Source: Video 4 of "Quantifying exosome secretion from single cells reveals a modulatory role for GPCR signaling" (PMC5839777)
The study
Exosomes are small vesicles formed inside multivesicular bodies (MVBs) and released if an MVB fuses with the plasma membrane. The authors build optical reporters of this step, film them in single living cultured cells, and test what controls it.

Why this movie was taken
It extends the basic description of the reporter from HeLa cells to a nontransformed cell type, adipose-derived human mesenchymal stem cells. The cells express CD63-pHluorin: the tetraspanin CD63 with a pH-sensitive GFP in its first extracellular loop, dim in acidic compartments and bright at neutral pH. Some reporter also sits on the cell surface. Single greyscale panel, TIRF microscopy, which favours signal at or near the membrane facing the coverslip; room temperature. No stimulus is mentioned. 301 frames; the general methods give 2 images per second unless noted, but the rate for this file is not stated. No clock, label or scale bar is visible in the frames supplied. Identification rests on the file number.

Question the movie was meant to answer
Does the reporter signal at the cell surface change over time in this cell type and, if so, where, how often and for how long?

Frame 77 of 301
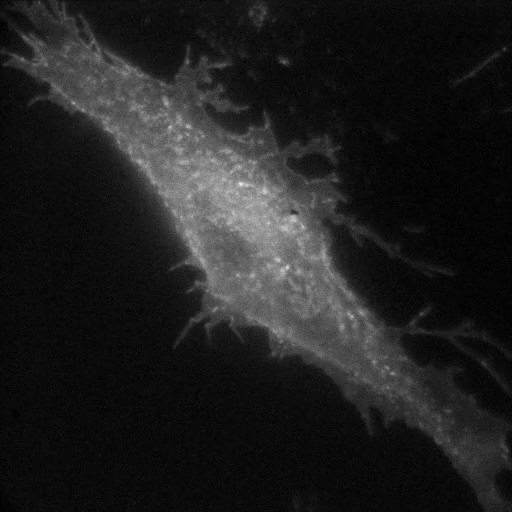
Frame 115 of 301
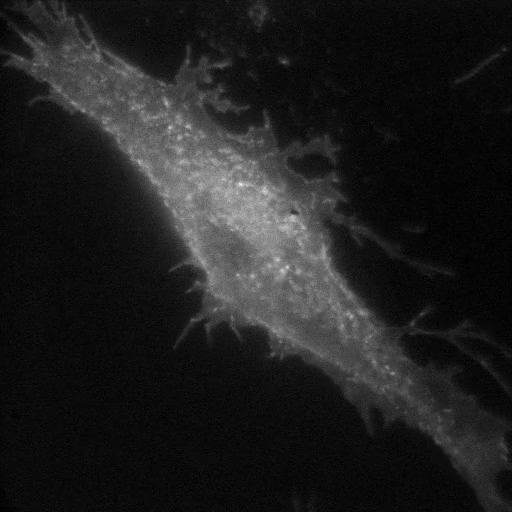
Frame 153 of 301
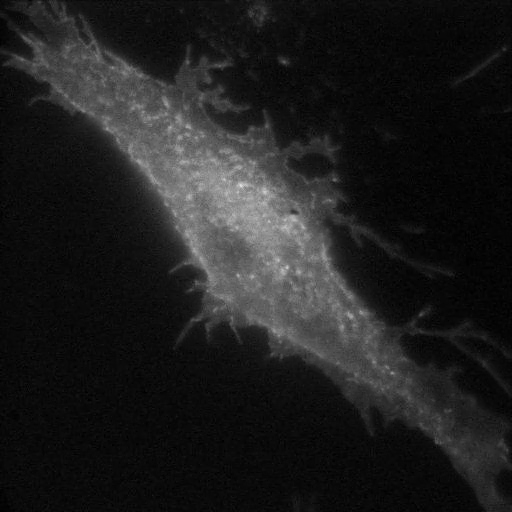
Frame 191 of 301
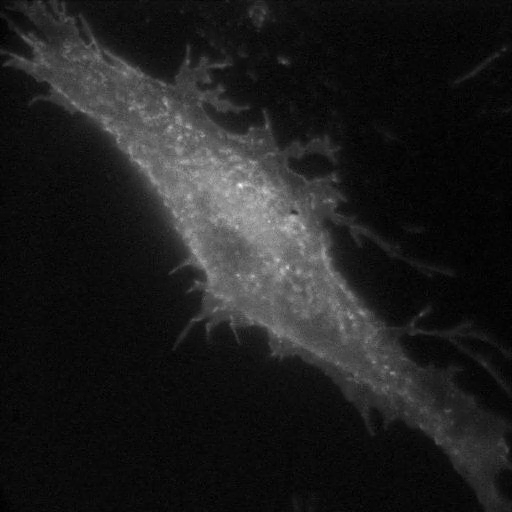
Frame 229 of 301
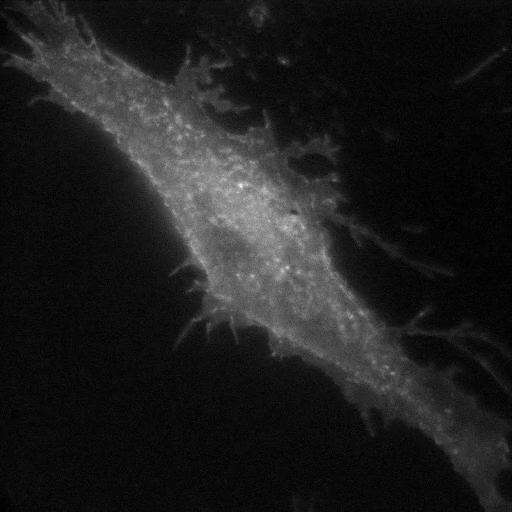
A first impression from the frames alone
Two clear fusions about 155 frames apart flank the same persistent punctum. Seen: the flash at frames 50-51 and the flash at 205-206 each appear directly beside a punctum present from frame 1 to the end. Comparing the close-ups at frames 52 and 206, it looks like the same punctum, with the flashes on different sides of it, only a few per cent of the close-up width away. The punctum itself neither flashes nor disappears. Inference: it may mark a reusable release site, such as a docking patch, an older fusion site holding exosomes, or a CD63-rich platform that captures MVBs. This is sharper than the earlier statement that all three sites share a margin. Two events could fall together by chance where puncta are dense.

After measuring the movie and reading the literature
Two release flashes near one spot: likely chance
In one stem cell, two of five flashes that look like vesicle release appear on either side of the same fixed bright spot, but both are clearly separated from it, and two other filmed cell types show no tendency of such flashes to sit near bright spots.

The deciding test comes first, and it is limited. A docking or adhesion marker, and many stem cells, would be needed to call the spot a release site; neither exists here. The test that can be run, whether flashes lie closer to persistent puncta than chance, does not repeat in other movies and is mixed in this one.

When an acidic multivesicular body fuses with the surface, CD63-pHluorin lights up abruptly. In this cell 2 of 5 well-formed flashes, 155 frames apart, lie near one long-lived bright spot. They rise within two frames from a flat baseline and fade with a time constant near 20 frames; that they are fusions is inferred. The spot is one object, steady within half a pixel.

'Directly beside' is too strong. The flashes are 8.7 and 8.2 px from the spot, over six times its own width. The third strong flash lies 20 px away.

Is that closer than chance? Against the whole footprint, one shared spot is unusual (P = 0.01-0.03), and flashes sit closer than random to the brightest tenth of puncta (P = 0.039). But the flashes also cluster, so some sharing is expected. When each flash is moved only locally, the same tests give P = 0.08-0.12 and 0.14. With 24 accepted events in HeLa (Video 1) there is no excess near puncta; with 65 in SiHa (Video 2) flashes sit farther from them than random, with the caveat of two cells in that footprint. Five events give little power, so a weak link is not excluded. I put the spot being irrelevant at about 80%.

What the spot is cannot be told. It does not fade as the flashes do, so it is not a similar decaying remnant; a stable exosome deposit, a kind known from other cells, would fit.

The three strongest flashes fall within 23 px of each other (P = 0.0005, or about 0.005 with five events). That may be a local release zone or uneven vesicle supply. It was chosen after the fact, in one cell.

The paper says only that stem cells behave like HeLa with fewer events, and that HeLa shows no preferential sites. None of the five main figures opened, nor Fig. S1, shows a stem cell. The legend's 20 frames per second fits poorly with reported CD63 durations, so times stay in frames. The nearest known result is post-Golgi secretion hotspots at focal adhesions.

One Video 2 position flashing three times within about 0.6 px is a better lead.

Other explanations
1. Docking platform or CD63-rich capture site. For: P = 0.039 for brightest puncta in V4, shared-pair P 0.01-0.03 whole footprint. Against: local nulls 0.08-0.14 and no repeat in V1 or V2. The decisive test (docking, adhesion or clathrin marker; many MSCs) cannot be run here. About 8%.
2. Older fusion site holding exosomes. The punctum keeps about 90% of its amplitude over 301 frames, like the background (112 to 104), while A and B decay with tau near 20 frames, so it is not decaying like A or B. A long-lived deposit remains possible, since the paper finds surface-attached EVs and CD63 signals averaging 106 s. Plausible identity; does not explain flashes beside it.
3. Local release zone without the punctum, or uneven MVB supply: A, B, C cluster (P = 0.0005, post hoc, 3 events, 1 cell; 0.004-0.007 with 5). About 20% for a real zone; overlaps with the best explanation.
4. Artefact (drift, splice): not supported.
5. One MVB moving and opening twice: untestable, because acidic MVBs are dark.

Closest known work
Nearest: PMC6605799 (opened), secretion hotspots juxtaposed to focal adhesions for post-Golgi RAB6 carriers. Same: repeated release in restricted areas. Different: other carriers, adhesion marker, many cells. Left as new here: only one unrepeated pair beside a CD63 punctum, not shown to exceed chance.
PMC5839777 (source, opened): same movie, no preferential sites reported in HeLa, no punctum analysis.
PMC4435734 (opened): CD63-pHluorin secretion and adhesion in HT1080, no persistent punctum as release site in passages read.
PMC7190671 (opened): extracellular CD63-pHluorin puncta are exosome deposits; a possible identity for the punctum.
PMC11605659 (opened): MVBs and insulin granules lie apart in beta cells; no repeated MVB site in passages read.
PMC6080937 (opened): CD63-pHluorin release, nothing on site reuse in passages read.
PMC12393827 (search opening only): liprin-alpha1 positions insulin granule fusion.

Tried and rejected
Drift, splices, punctum swap: not seen. Punctum decaying like a flash: no. Punctum contrast around A fell 43.8 to 37.5, around B 39.1 to 35.0, around C 38.2 to 39.3: the two drops are about 2-3 SD of single frames, coincide with the two flanking flashes, and count mildly for a link, though the ring used as background may pick up flash light and the trace wanders as much elsewhere. First detector run in V1 and V3 was swamped by the burned-in clock; masked and rerun, after which clear fusion-like flashes in V1 and V2 serve as positive control. In a check only the top 25 of 65 V2 events were used; a check uses all 65. V2 clustering at 23 px is confounded by two cells. Lead for another report: 1 site in V2 (182,143) flashes 3 times (decoded indices 229, 270, 353) within about 0.6 px, no bright spot before the first; 3 close pairs from this one site, null P = 0.004, post hoc.

